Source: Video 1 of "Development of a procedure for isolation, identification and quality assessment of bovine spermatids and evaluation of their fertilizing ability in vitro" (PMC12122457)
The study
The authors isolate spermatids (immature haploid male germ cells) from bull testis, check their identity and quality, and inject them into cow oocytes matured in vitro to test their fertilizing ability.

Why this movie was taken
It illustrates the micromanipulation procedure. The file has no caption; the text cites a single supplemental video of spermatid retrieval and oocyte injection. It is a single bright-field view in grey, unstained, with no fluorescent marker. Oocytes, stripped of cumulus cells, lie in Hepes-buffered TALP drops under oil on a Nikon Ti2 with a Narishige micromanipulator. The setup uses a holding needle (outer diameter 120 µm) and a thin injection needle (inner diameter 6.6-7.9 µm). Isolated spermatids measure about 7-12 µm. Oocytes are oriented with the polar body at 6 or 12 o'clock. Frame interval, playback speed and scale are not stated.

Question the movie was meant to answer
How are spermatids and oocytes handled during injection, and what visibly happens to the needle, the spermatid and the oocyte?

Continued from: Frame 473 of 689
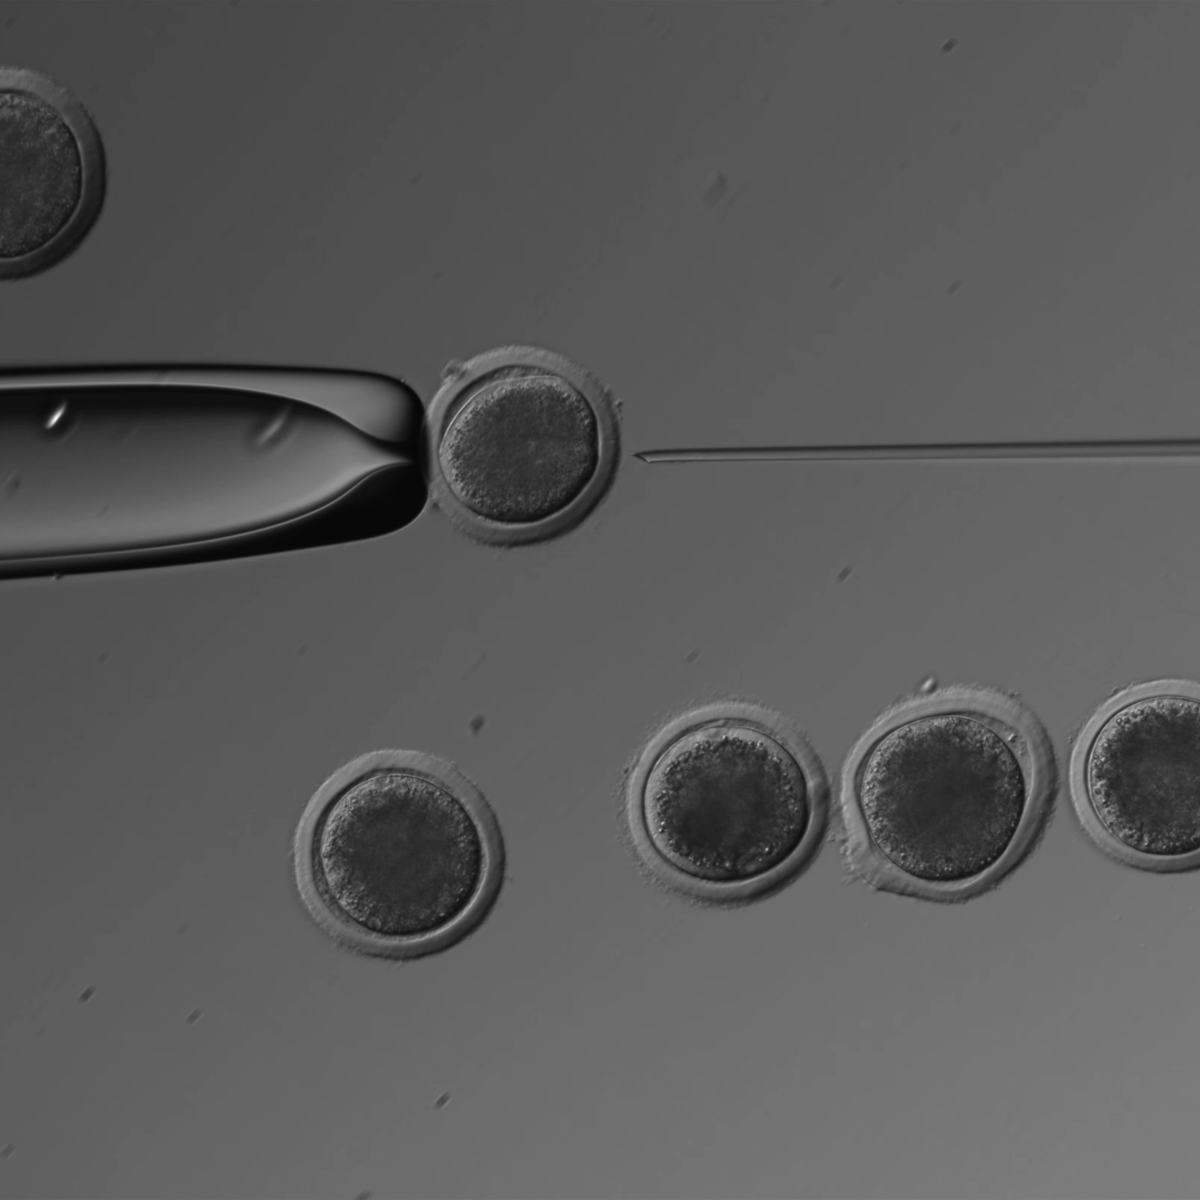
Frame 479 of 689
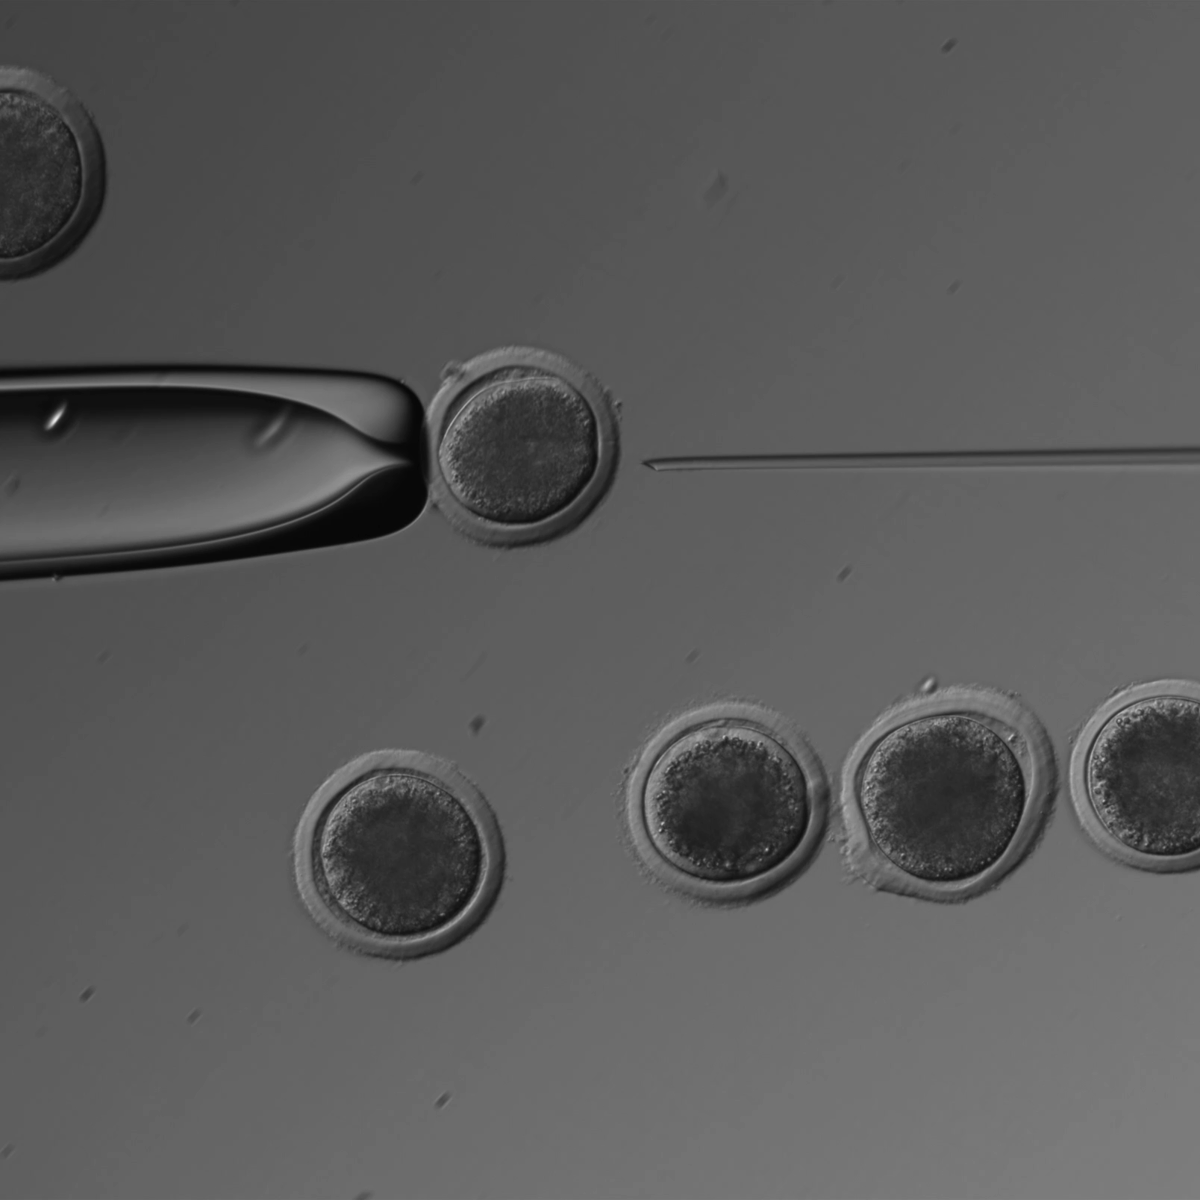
The oocyte has come to rest, with no further visible response to the needle's exit. The shift toward the presumed polar-body side noted at frame 473 has stopped: zona, perivitelline space and ooplasm keep their positions and outlines through frame 479. That fits a brief passive resettling against the holding pipette.

Only the needle moves, backing a little farther from the coat and sliding slightly sideways. The egg does not follow, and no strand stretches between them, so no visible tether of membrane or cytoplasm remains. The ooplasm neither shrinks nor leaks, which again fits a resealed oolemma.

This stability says little about fertilization. In mammalian eggs generally, calcium oscillations and cortical granule release would not be expected to show in an unstained view like this, and second polar body extrusion typically takes hours. The injected body has probably been left in the ooplasm, but I cannot recognize it there.

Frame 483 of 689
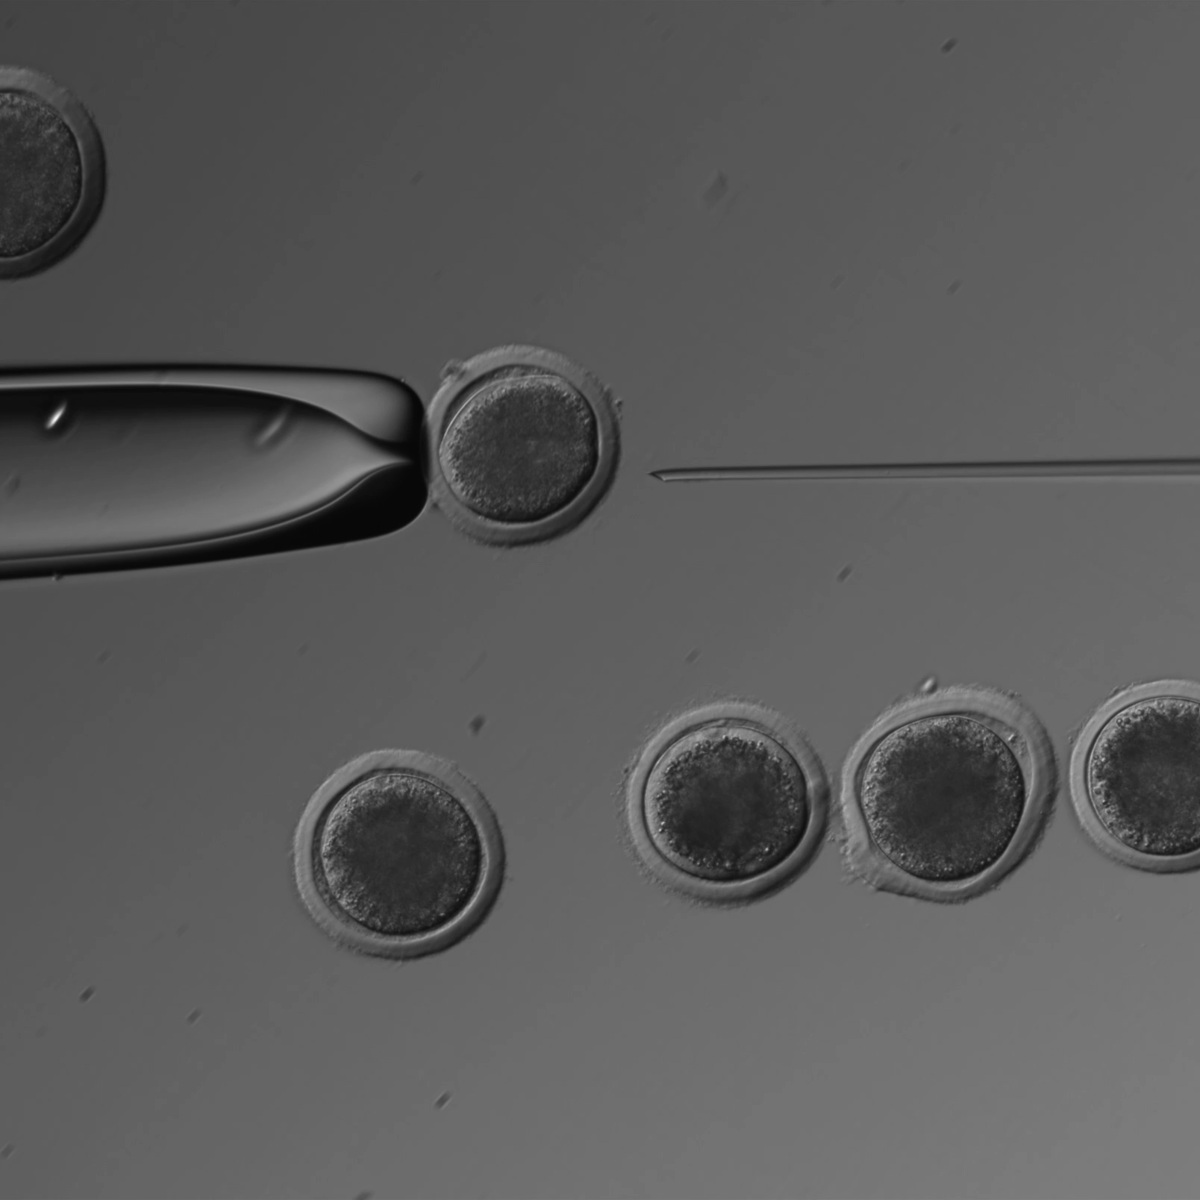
The injected oocyte stays at mechanical rest: its zona, perivitelline space and ooplasm keep the same outline, and any shift is too small to separate from frame-to-frame jitter. Only the needle moves, backing off slightly and sliding sideways, away from the presumed polar-body side, by a little less than its own width. The egg does not follow this sideways motion, which strengthens the view that no strand of membrane or cytoplasm still ties it to the tip.

The ooplasm neither shrinks nor sheds granules at the entry side, so the cell continues to hold its contents, as expected after its oolemma resealed. The neighbouring oocytes are also unchanged, so the needle's motion disturbs the surrounding medium too little to move them. The needle tip looks empty, which agrees with the loaded body having been left in the egg; this brief interval adds nothing on activation.

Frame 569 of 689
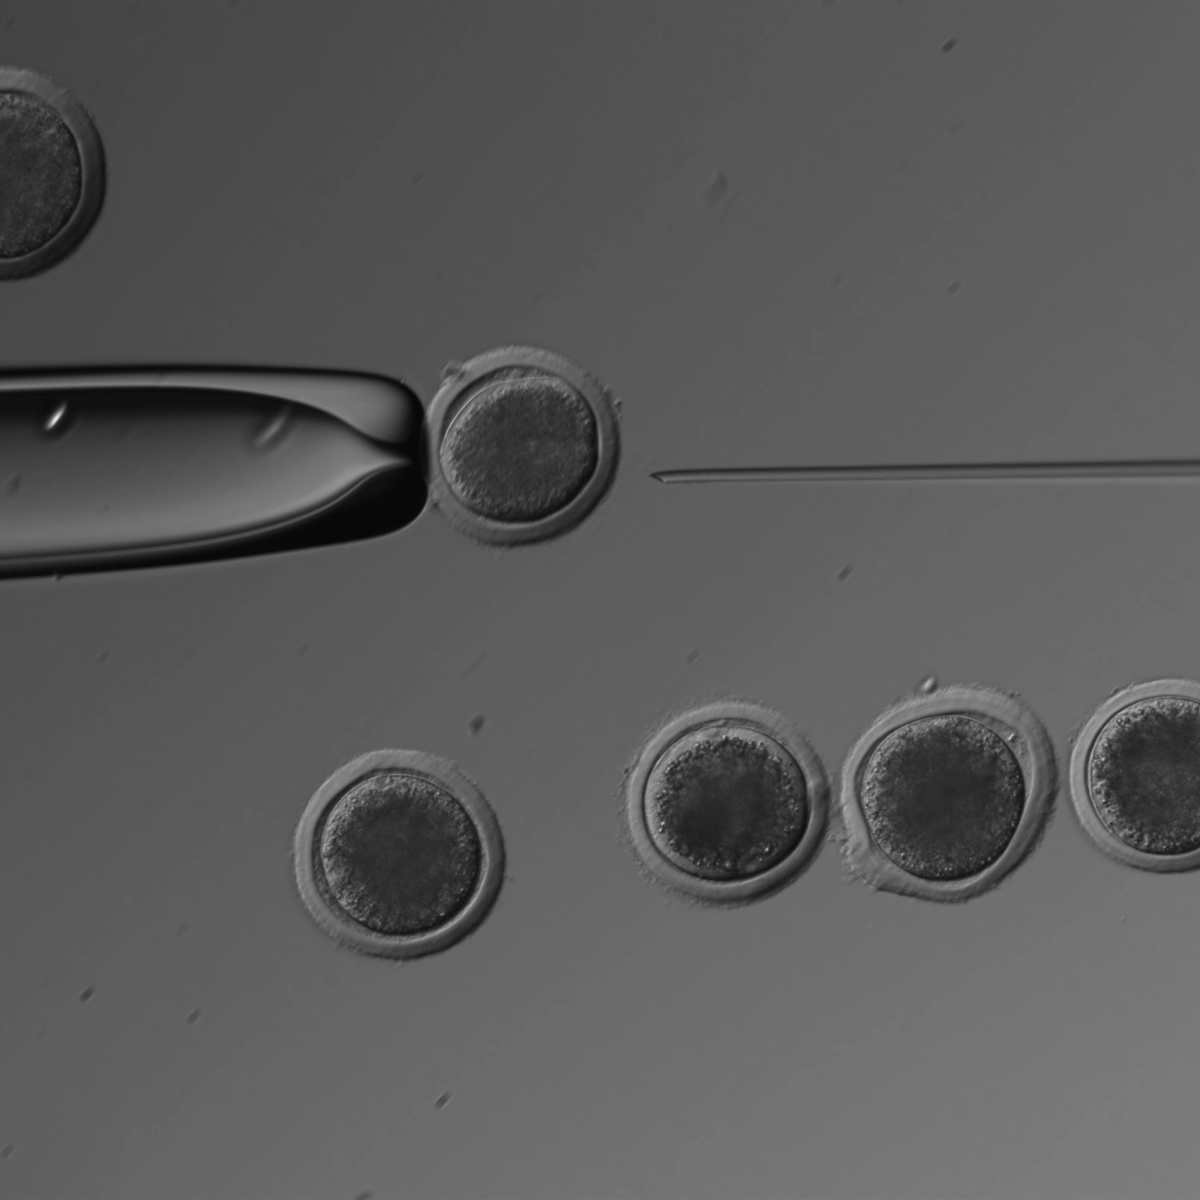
The injected oocyte did not visibly change over this interval, and the needle has also stopped just outside the zona. The ooplasm keeps its size and smooth edge, including where the needle entered, and the perivitelline space stays clear of escaped granules.

This longer stillness adds some weight to the earlier reading. An egg whose oolemma stayed open would probably let cytoplasm seep into the perivitelline space, or would swell and break down as medium and calcium entered. The oocyte shows none of this after having cytoplasm drawn out and pushed back, so its membrane has most likely resealed. Slower damage remains possible, because the frame interval is unknown and lysis after injection can be delayed.

The egg also stays against the holding pipette with no needle bracing it, which fits gentle suction on the zona. A small pale spot persists in the ooplasm near where the needle tip had been, but it cannot be told apart from native granules or injected medium, and activation cannot be judged from this rest.

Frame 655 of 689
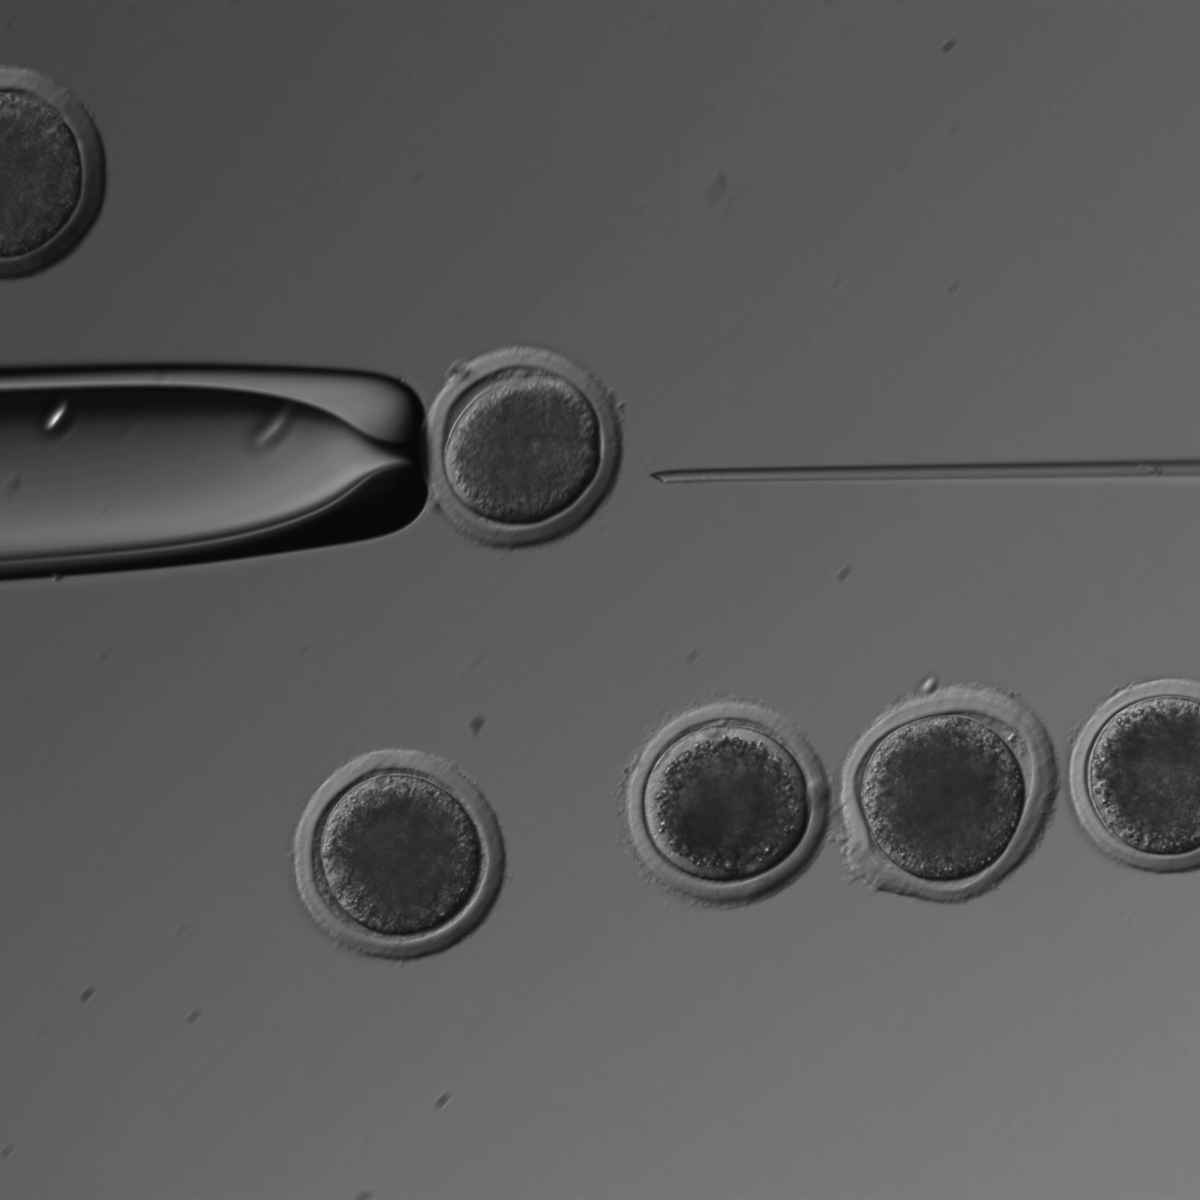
The injected oocyte remains intact but shifts very slightly as a whole, by about 1% of its diameter away from the holding pipette, mostly before frame 601. Any rotation is no more than a degree or two, while the pipette and the free oocytes stay put. Eased suction or slow fluid flow could do this. The line across the zona at the entry point becomes clearer again, so the slit persists in this acellular matrix. The ooplasm neither leaks nor shrinks.

The needle tip stays still, but from about frame 617 a second small, elongated body enters the visible shaft from far back and moves steadily toward the tip. It is similar in size to the body loaded behind the bevel at the start, so it is most likely another spermatid queued in the needle for the next oocyte; debris would look alike. The fluid column is therefore being pushed slowly forward again.

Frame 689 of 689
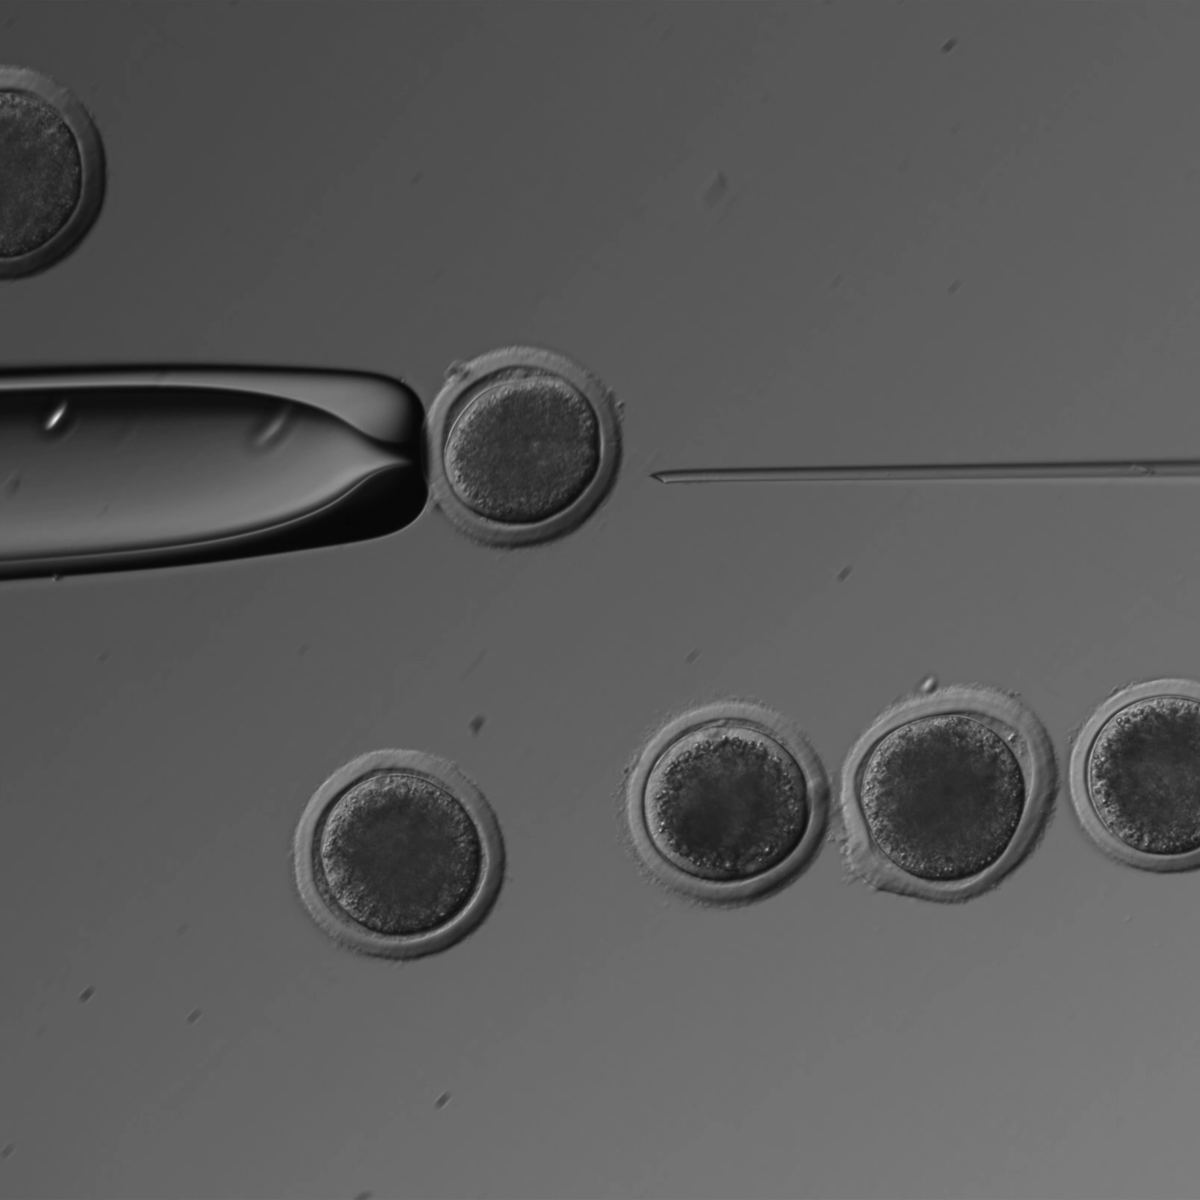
The injected oocyte ends the movie intact and at rest. Its zona, ooplasm outline and perivitelline space match those at frame 655, so the slight shift I described then has not continued. The ooplasm is not swelling, shrinking or leaking, which still fits an oolemma that resealed after the injection.

Only the needle's contents change. The second body advances toward the tip until about frame 665, then slips back slightly and stops, so it ends about half a shaft width nearer the tip than at frame 655. This looks like the operator bringing the next cell forward and halting the flow, though its identity is unproven.

The movie therefore shows that the egg survives puncture, aspiration of a little cytoplasm and its re-injection over the time filmed. A spermatid-sized body goes into the egg and the needle comes out without it, but the body cannot be recognized inside the ooplasm. Activation or fertilization would have to be tested later, for example by pronuclei or cleavage.

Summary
A mature cow egg is a soft, lipid-rich cell inside an elastic zona pellucida. Because a spermatid cannot cross the coat or fuse with the oolemma by itself, a needle must carry it in. Playback speed is unknown, so times are frame numbers.

The movie starts with the needle loaded: a small elongated body, about 10 µm long if the ooplasm is near 120 µm across, lies behind the bevel and is most likely a spermatid. The egg rested intact until about frame 45. The needle then dented the zona and squeezed the ooplasm; its bevel was through by about frames 81-83, and the coat sprang back along the shaft at about 86-93. With the tip near mid-ooplasm, suction (about 118-153) drew the body and then a plug of granular ooplasm up the shaft. The flow reversed, both ran back into the egg by about 165, and a swirl spread from the tip at 169-177. A slight draw-back followed (180-212). The needle withdrew part-way (about 320-360), fluid was pushed in again (about 368-415), and the needle left the zona by about 462, without the body. From frame 479 to 689 the egg stayed whole, with only a shift of about 1%. I saw no leakage, swelling or collapse, so the oolemma, almost certainly broken by the suction, most likely resealed.

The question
The movie answers most of it. It shows the oocyte held opposite the needle (frame 1), zona indentation (51-81), passage and recoil (81-93), aspiration of cytoplasm (118-153), expulsion into the ooplasm (157-177), a second gentle push (368-415), withdrawal (320-360 and 395-462) and an intact egg afterward. Material at 12 o'clock fits a polar body, but I cannot confirm it.

The spermatid's part is largely, not fully, answered. A body of the right size is loaded, drawn back, driven into the egg and absent from the needle at exit. Its identity is not proven by any stain, its release is hidden in dark cytoplasm, and retrieval is not shown. A pale spot left where the tip had been might be the cell, but a similar spot lay near there before injection. A second body moving toward the tip from about frame 617 is probably the next cell. Fertilization cannot be judged.

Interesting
First, the egg tolerated a plug of cytoplasm, about half a percent of its volume, being drawn out and returned. I am confident of the flow and fairly confident of membrane rupture. A membrane-impermeant dye in the medium would show when the oolemma opens and closes.

Second, the coat stayed pressed inward after the bevel had passed through it and then sprang back abruptly, and the ooplasm rounded up with it. Grip between zona and shaft probably held the strain, and the later outward drag during withdrawal fits the same friction. I am confident of the recoil, less so of its cause. Measuring needle force in eggs with and without a zona would test this.

Third, the held egg looks more evenly granular, whereas several free eggs have a darker centre and coarser granules at the edge. This could reflect differences in lipid distribution or cytoplasmic maturity, but a different focal height could explain it, so my confidence is low. Focal stacks with lipid and DNA staining, then tracking development, would test it.

